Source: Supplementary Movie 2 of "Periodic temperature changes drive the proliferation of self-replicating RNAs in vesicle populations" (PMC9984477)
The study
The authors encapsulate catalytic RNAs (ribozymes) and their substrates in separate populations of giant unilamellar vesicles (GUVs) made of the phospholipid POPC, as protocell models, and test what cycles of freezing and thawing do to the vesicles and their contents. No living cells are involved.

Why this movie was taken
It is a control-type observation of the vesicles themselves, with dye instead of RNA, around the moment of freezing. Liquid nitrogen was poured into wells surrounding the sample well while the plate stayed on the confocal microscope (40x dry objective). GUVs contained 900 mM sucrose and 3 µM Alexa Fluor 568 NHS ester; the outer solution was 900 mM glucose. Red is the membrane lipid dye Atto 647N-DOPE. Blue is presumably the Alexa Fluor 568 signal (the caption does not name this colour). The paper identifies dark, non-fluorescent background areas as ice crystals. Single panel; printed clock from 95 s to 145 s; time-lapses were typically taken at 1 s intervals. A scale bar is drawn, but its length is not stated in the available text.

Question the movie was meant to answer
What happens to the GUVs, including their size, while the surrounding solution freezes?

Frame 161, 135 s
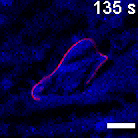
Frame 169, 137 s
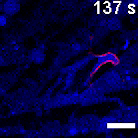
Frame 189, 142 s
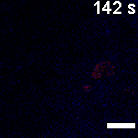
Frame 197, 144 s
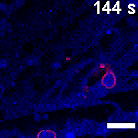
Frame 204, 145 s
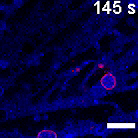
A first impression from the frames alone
A small closed compartment remains, without the dye enrichment expected from shrinkage of the whole vesicle. Frames: at 144-145 s an apparently continuous membrane outline, about a quarter of the original diameter, encloses dye of roughly the original lumen brightness. Inference: if this were the whole vesicle shrunk with its dye retained, the dye should be many times brighter. A resealed fragment or pinched lobe that kept a sample of the contents fits better. Such size reduction by fragmentation would matter for protocells, because most cargo would be released while a small part stays enclosed. Quenching, an off-centre section or hidden lobes limit the comparison.

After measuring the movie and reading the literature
Ruptured vesicle leaves a small dye-filled remnant
In the one artificial vesicle that could be followed as ice tore it open, a ball about a quarter as wide remained with dye at about its original brightness, so that ball is not the whole vesicle shrunk with all its cargo; whether it is sealed and separate is not shown.

What could not be tested comes first. There is one plane, no bleaching test, no outside dye and no calibration, so whether the final ball is sealed and separate remains open. Everything below concerns one vesicle; no other movie shows rupture at freezing.

That vesicle is 21 µm across when ice arrives. At 134 s its outline buckles; at 135 s the membrane is open and dark fingers lie across its interior. Blue in the old footprint falls from 176 to 87 to 53. A dye-filled tube hooks over and rounds into a ball 5.7 µm wide by 145 s.

The first reader's observation holds. The ball is 0.27 of the original width, with a ring at all 24 angles sampled. Its core reads 174 grey levels, against 179 ± 10 for equal discs in the intact lumen; at 144 s it reads 152, and while forming at 139 s 161. Full retention predicts 53-72 times more dye. Saturation, bleed-through, bleaching and moderate blur do not hide such a rise. Read as a sphere on a linear display, the ball holds about 1.2-1.9% of the dye.

The interpretation is only partly supported. The ball is not the whole vesicle shrunk with its dye. That it is a resealed fragment is merely more likely than not. At 140-143 s another plane or focus shows a two-limbed membrane arch and a separate round body, and a neck is visible at 144 s. At 145 s dye is higher inside than outside in all eight sectors, but at the lower left only 160 against 138, so a leak or refill remains possible. The percentage describes the ball, not all that the vesicle kept. A claim in my first report that the tube was brighter than the lumen failed a matched test and is withdrawn.

Movie 3, during thawing, gives a mixed comparison: one vesicle shrinks and its core brightens 1.1- to 1.8-fold, below the 2.8-fold expected but not zero. Movie 1 gave no usable comparison.

The paper already contains the result. Supplementary Fig. 17c prints this vesicle and its final ball, and 17a shows smaller diameters. The movie description states rupture with recovery at smaller diameter. Supplementary Fig. 9, opened on re-check, shows GUV intensity falling after freeze-thaw, with 22% content loss. Together these already say smaller and not brighter. Later freeze-thaw papers report rupture, loss or smaller vesicles in populations. What is left as new is a rough dye estimate for one ball, so interest is low.

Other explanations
1. Whole vesicle shrunk with all dye (<3%): needs 53-72x, measured 0.85-0.97x. Quenching that cancels this is implausible but uncalibrated.
2. One visible lobe of a larger connected body (about 30%): for it, a two-limbed arch and a separate round body at 140-143 s, and a neck at 144 s; against it, only a faint neck patch at 145 s. It would leave the bulb's own brightness unchanged but void 1-2% as the vesicle's total.
3. Bulb open, leaky or refilled from dye-rich surroundings (about 15%): for it, lower-left outside 138 against 160 inside; against it, other sectors outside 27-98.
4. Off-centre section (unlikely alone): even a doubled diameter predicts about 7-9x.
5. Compression or display artefact (<5%): chroma blocks blur edges but cannot hide a large rise.

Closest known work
Nearest: PMC9984477 (source, passages opened): same vesicle, same rupture and smaller recovery, plus population content loss without brightening. Left as new: only a rough dye estimate for this one bulb.
PMC13737446 (passages opened): freeze-thaw rupture and content loss of POPC GUVs by flow cytometry; no single-vesicle freezing movie seen in those passages.
PMC13639342 (passages opened): lower GUV number and reduced apparent size after freeze-thaw, with rupture and reconstitution discussed.
PMC8188222 (abstract only): partial bursting and collapse of GUVs after electric pulses.
Peter & Schwille 2023, ChemSystemsChem: seen only as a citation, not found in the open collection; may contain the same.

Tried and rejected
Rejected as explanations: display saturation and steady bleaching, membrane bleed, moderate axial blur, repeated frames as independent evidence.
Withdrawn: that the tube at 136-137 s peaks above the lumen (203-206). With the same statistic, the 40 brightest smoothed pixels average 181-191 in the tube window and 219-221 in the intact lumen, although the tube fills less of the window.
Against a clean fragment: neck and lobes, weak lower-left step, two bulb readings below the lumen disc range, Movie 3 enrichment of 1.1-1.8x.
Not usable: second GUV (124 rising to 153, cut by the edge); summed in-plane membrane (61.7k to 18.2k, section changes); Movie 1 point readings. Automatic detection failed on many frames, so hand-placed ROIs were used.

